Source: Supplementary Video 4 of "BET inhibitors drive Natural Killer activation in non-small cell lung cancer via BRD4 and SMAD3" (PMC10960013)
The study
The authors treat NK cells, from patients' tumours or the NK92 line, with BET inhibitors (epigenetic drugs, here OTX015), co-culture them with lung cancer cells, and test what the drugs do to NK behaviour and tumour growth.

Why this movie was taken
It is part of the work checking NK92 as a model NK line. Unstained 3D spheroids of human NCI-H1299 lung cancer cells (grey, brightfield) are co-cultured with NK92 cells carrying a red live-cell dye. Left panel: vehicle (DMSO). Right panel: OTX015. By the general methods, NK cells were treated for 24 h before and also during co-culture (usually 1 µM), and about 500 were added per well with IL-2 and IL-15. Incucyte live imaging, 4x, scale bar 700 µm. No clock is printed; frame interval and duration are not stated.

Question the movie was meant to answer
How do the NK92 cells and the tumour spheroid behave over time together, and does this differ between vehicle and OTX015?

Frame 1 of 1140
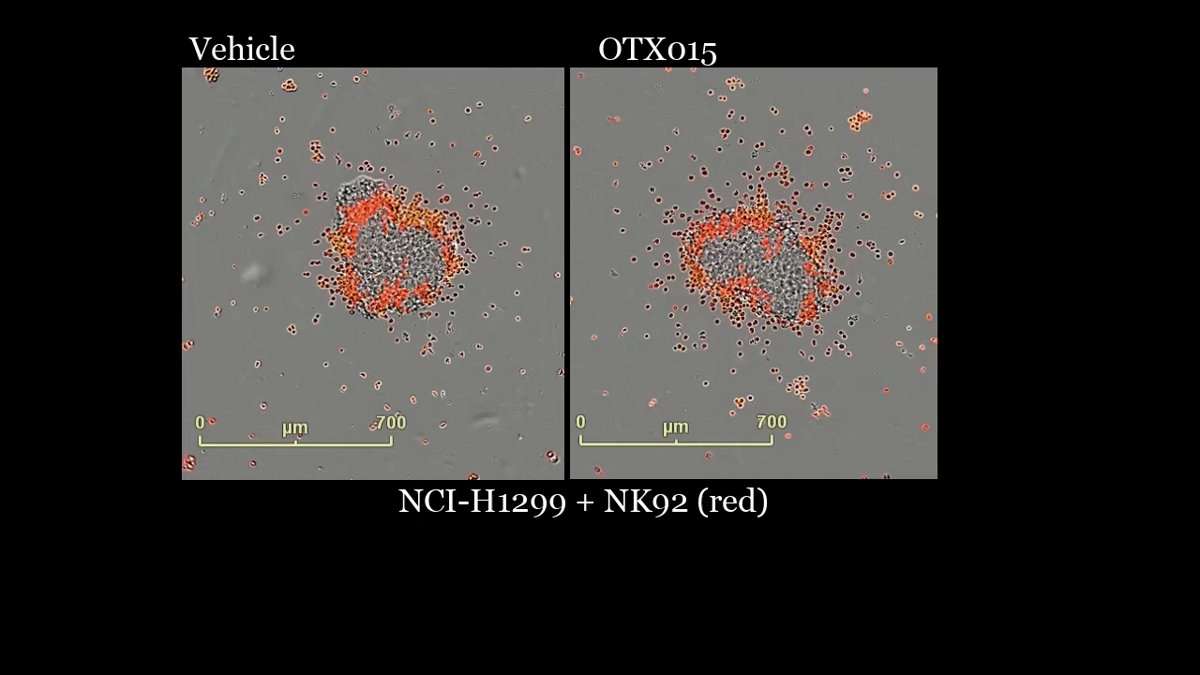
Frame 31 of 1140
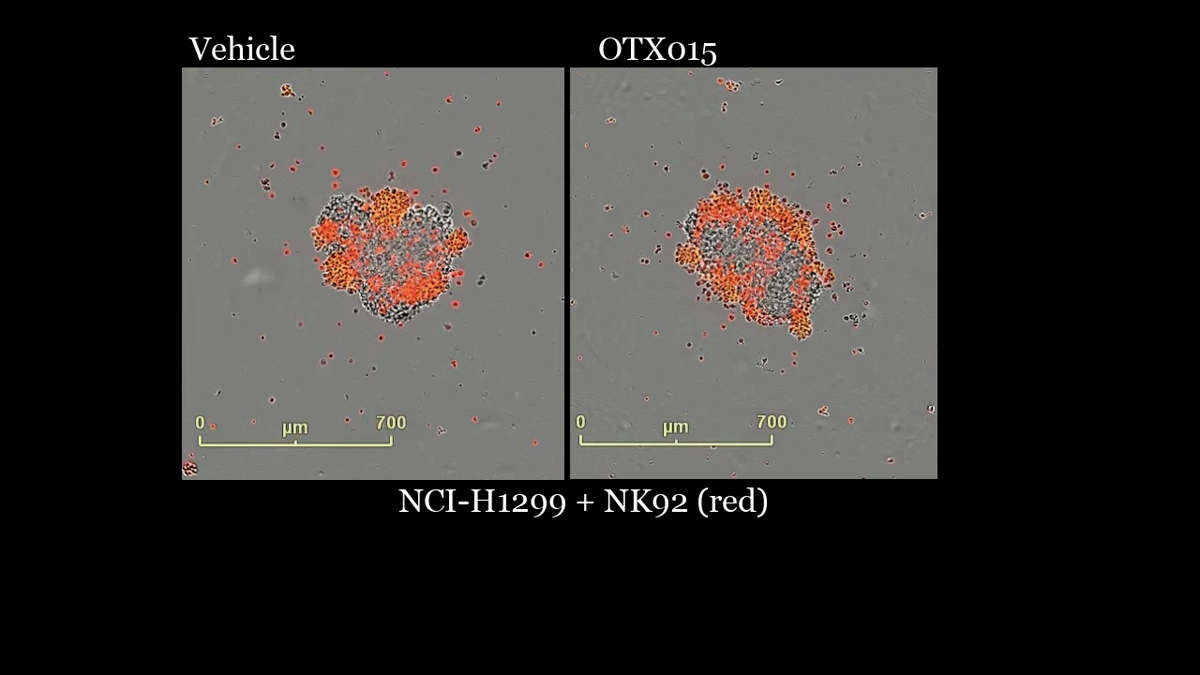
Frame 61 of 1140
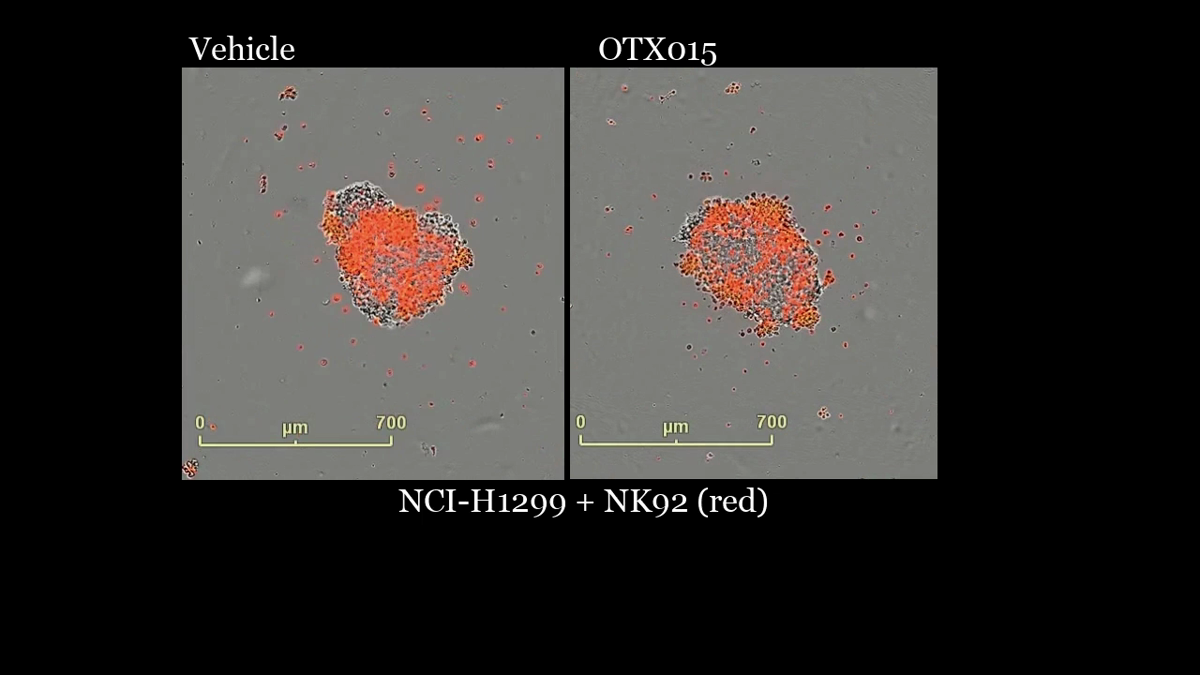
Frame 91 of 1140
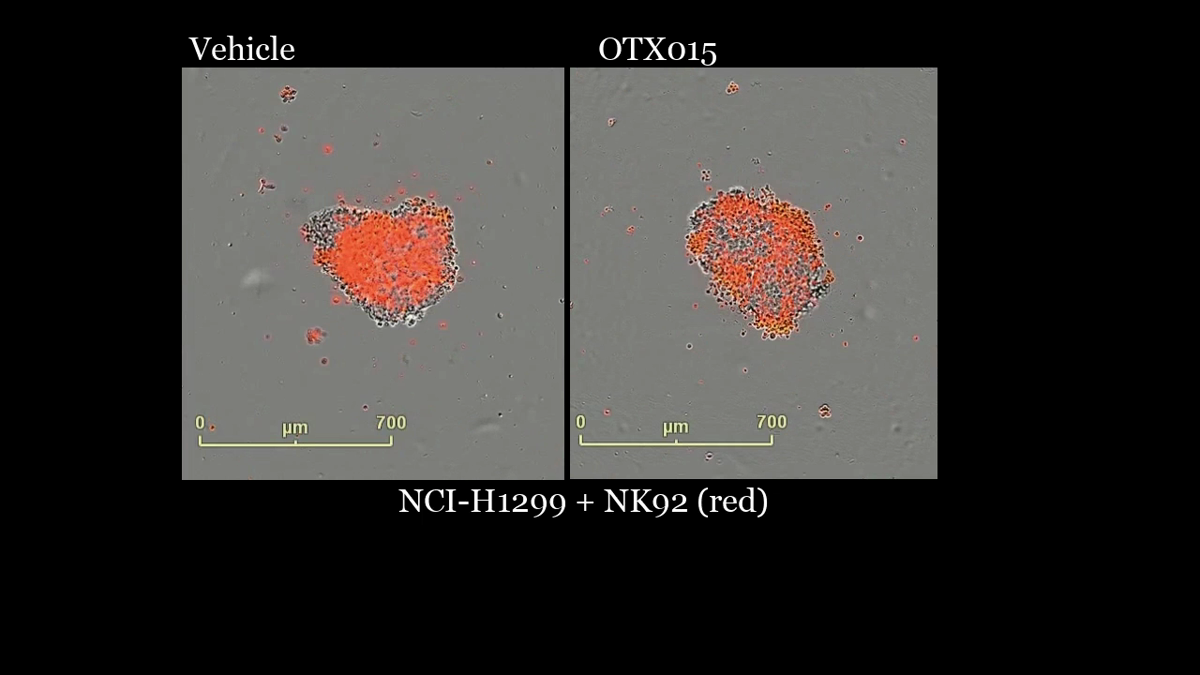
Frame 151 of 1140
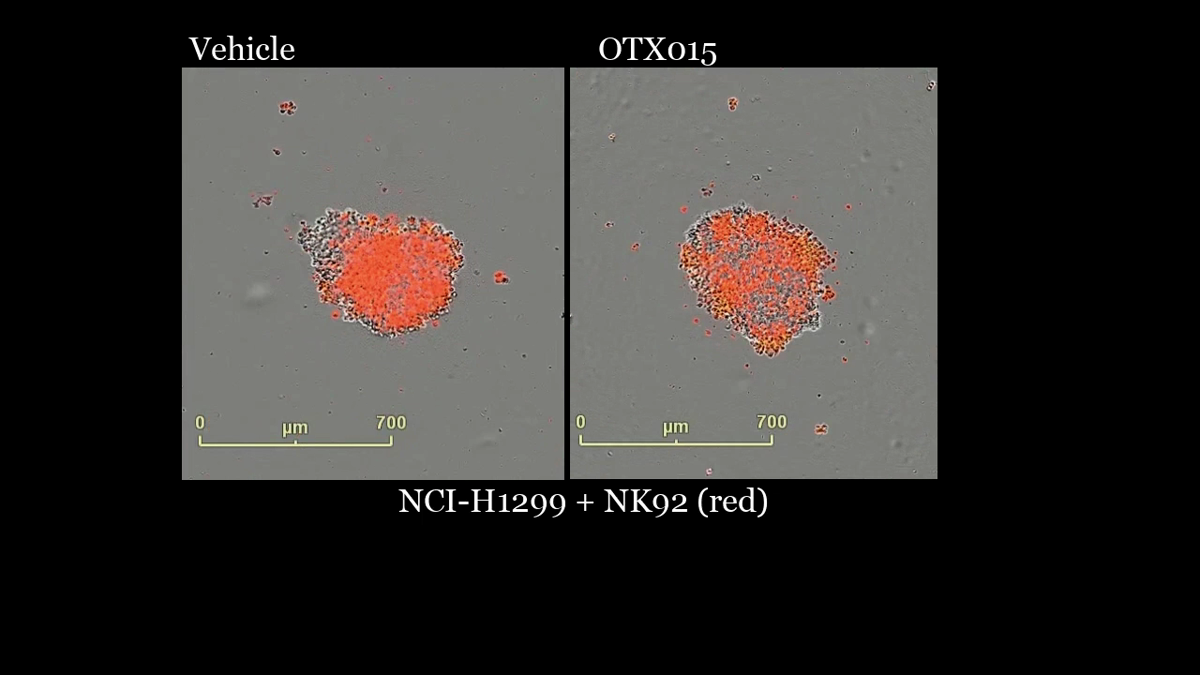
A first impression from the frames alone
NK dye may cover more tumour than the stated NK number can account for, suggesting dye transfer, more NK cells than stated, or blur. Seen: vehicle label goes from a patchy collar to nearly confluent and almost textureless in three image steps, while treated label stays a cell-scale mosaic. Inference: from the scale bar, the labelled vehicle body at frame 91 is very roughly 1.5 x 10^5 square micrometres. About 500 round cells of 10-12 micrometres would cover only about 4-6 x 10^4 if laid in a single layer, and stacking would reduce that further. Three things could fill the gap: more NK cells than the general methods state, fluorescence blur from cells above or below focus at 4x, or dye passing into tumour cells by leakage, trogocytosis, debris uptake or membrane bridges. Membrane exchange between lymphocytes and targets is established knowledge, but this movie does not show it. If dye transfers, the vehicle-OTX015 coverage difference would partly report transfer rather than NK location.

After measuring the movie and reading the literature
Wide cell footprints explain most excess NK dye
Red dye from the added killer cells quickly seems to fill the tumour ball, and because each cell paints a patch about twice as wide as assumed, most of the apparent excess disappears, although a remainder needs more cells, blur or some dye transfer that this movie cannot tell apart.

The decisive tests (dye in dissociated tumour cells, a nuclear NK reporter, a leakage control) cannot be run on these files; what follows is a budget from one well per arm.

NK92 cells begin as a red collar round a grey H1299 spheroid and within three image steps label almost the whole vehicle core. That is seen: the red share of the deep core goes from 0.37 to 0.99, and the labelled body measures 1.63e5 um2. The arms do not differ in total coverage then, 0.727 and 0.731; they differ in intensity, smoothness and core filling.

The supposed shortfall assumes each NK cell covers a 10-12 um disc. At the threshold used for the area, an isolated cell covers about 18-25 um, and about 25 um in brightfield with halo. At the first image, red in the mask is already 1.08e5 and 1.22e5 um2, twice the supposed ceiling, with 440 and 498 counted objects, 395 and 452 of them strictly red. Transfer before that image is not excluded. With random overlap 500 cells at 20-30 px cover 46-60% of the spheroid against 73% seen; a match needs about 700-1,060 cells. So footprint removes most of the gap, not all. Extra cells or glow could supply the rest, untested. Integrated red rising 1.75-fold in vehicle and 1.2-fold in OTX015 is likewise unexplained by footprint alone.

General leakage is disfavoured. One grey lobe touching the red stays nearly unlabelled from frame 105 to 465, about 24 h by inference, then becomes half red at frames 495-555. In Video 3 many spread H1299 cells stay grey to 48 h, by eye and uncounted. Against this, large green objects there rise from 3 to 19 (vehicle) and 8 to 21 (OTX015), integrated green rises two- to threefold, and two spread green objects look tumour-shaped. Arrival, clumping, brightening and uptake were not separable; tracking failed.

The paper plots the rapid rise for H1299 (Suppl. Fig. 4H) as 'immunological synapses', with OTX015 higher; this displayed vehicle well is brighter, a caution only. Suppl. Fig. 8 and Fig. 2 were read by legend, not viewed. Nearest opened paper, PMC13030966, shows dye moving without its organelle in other cells; nothing new is established here.

Verdict: filling real; most of the area argument comes from underestimated footprint; widespread dye transfer unproven and unlikely; minority transfer open.

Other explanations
1. More NK cells than 500 per well, as a contributor (about 55%, not exclusive). For: 440 and 498 objects already in a roughly 1.4 x 1.3 mm field, with stacked and off-field cells uncounted; the model wants about 700-1,060. Methods say 500/well while Suppl. Fig. 4D gives E:T 1:10 with 500-2000 tumour cells seeded, which do not readily agree. Against: strictly red objects are 395 and 452; no plated number for this well.
2. Dye transfer into many tumour cells as the MAIN cause (about 8%). For: unexplained remainder, rise in integrated red, textureless label. Against: persistent grey lobe (1 of 1), grey tumour cells in Video 3, excess area at the first image.
3. Dye in a MINORITY of tumour cells (about 35%). For: Video 3 has green spread, tumour-shaped objects, one in OTX015 (frames 241-320) and one in vehicle (frames 375-420), and large solid green objects increase (3 to 19; 8 to 21). Against: large or clumped NK92, overlying NK cells, brightening or carried-over free dye; back-tracking at 2 h failed.
4. Display clipping as the sole cause (about 5%): only 5-8% of red pixels have R>=240, though the overlay is uncalibrated.

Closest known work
PMC10960013 (source, opened in passages and figures): same assay, plots the red rise; no dye-transfer test found. Nearest other paper opened: PMC13030966 (passages): MitoTracker passes from astrocytes to neurons, also through conditioned medium, without mitochondria. Same caveat about dye labels; different dye and cells, and it has the genetic-label control missing here. By abstract only: PMC10917768 (limits of mitochondrial dyes), PMC4175751 (calcein and DiO pass between co-cultured cells), PMC11967428 (breast cancer cells take T-cell proteins by trogocytosis), PMC4422268 and PMC6417026 (immune cells infiltrate spheroids). What is left as new: nothing established; only an area-versus-cell-number check of one movie.

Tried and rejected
Coverage difference between arms at frame 91: absent (0.727 vs 0.731). Clipping as sole cause: 5-8% of red pixels near maximum. My earlier wording that footprint closes all the gap: withdrawn, since at the matching threshold 500 cells give 46-60%. Back-tracking of large green cells in Video 3: failed, identities lost between images (stage jumps), so acquisition is neither shown nor excluded. Elongated green objects: 0-2 per panel per sampled frame. Lobe mask is badly placed at frames 15-75 (lower quartile 34 at frame 75) and is used only from frame 105.

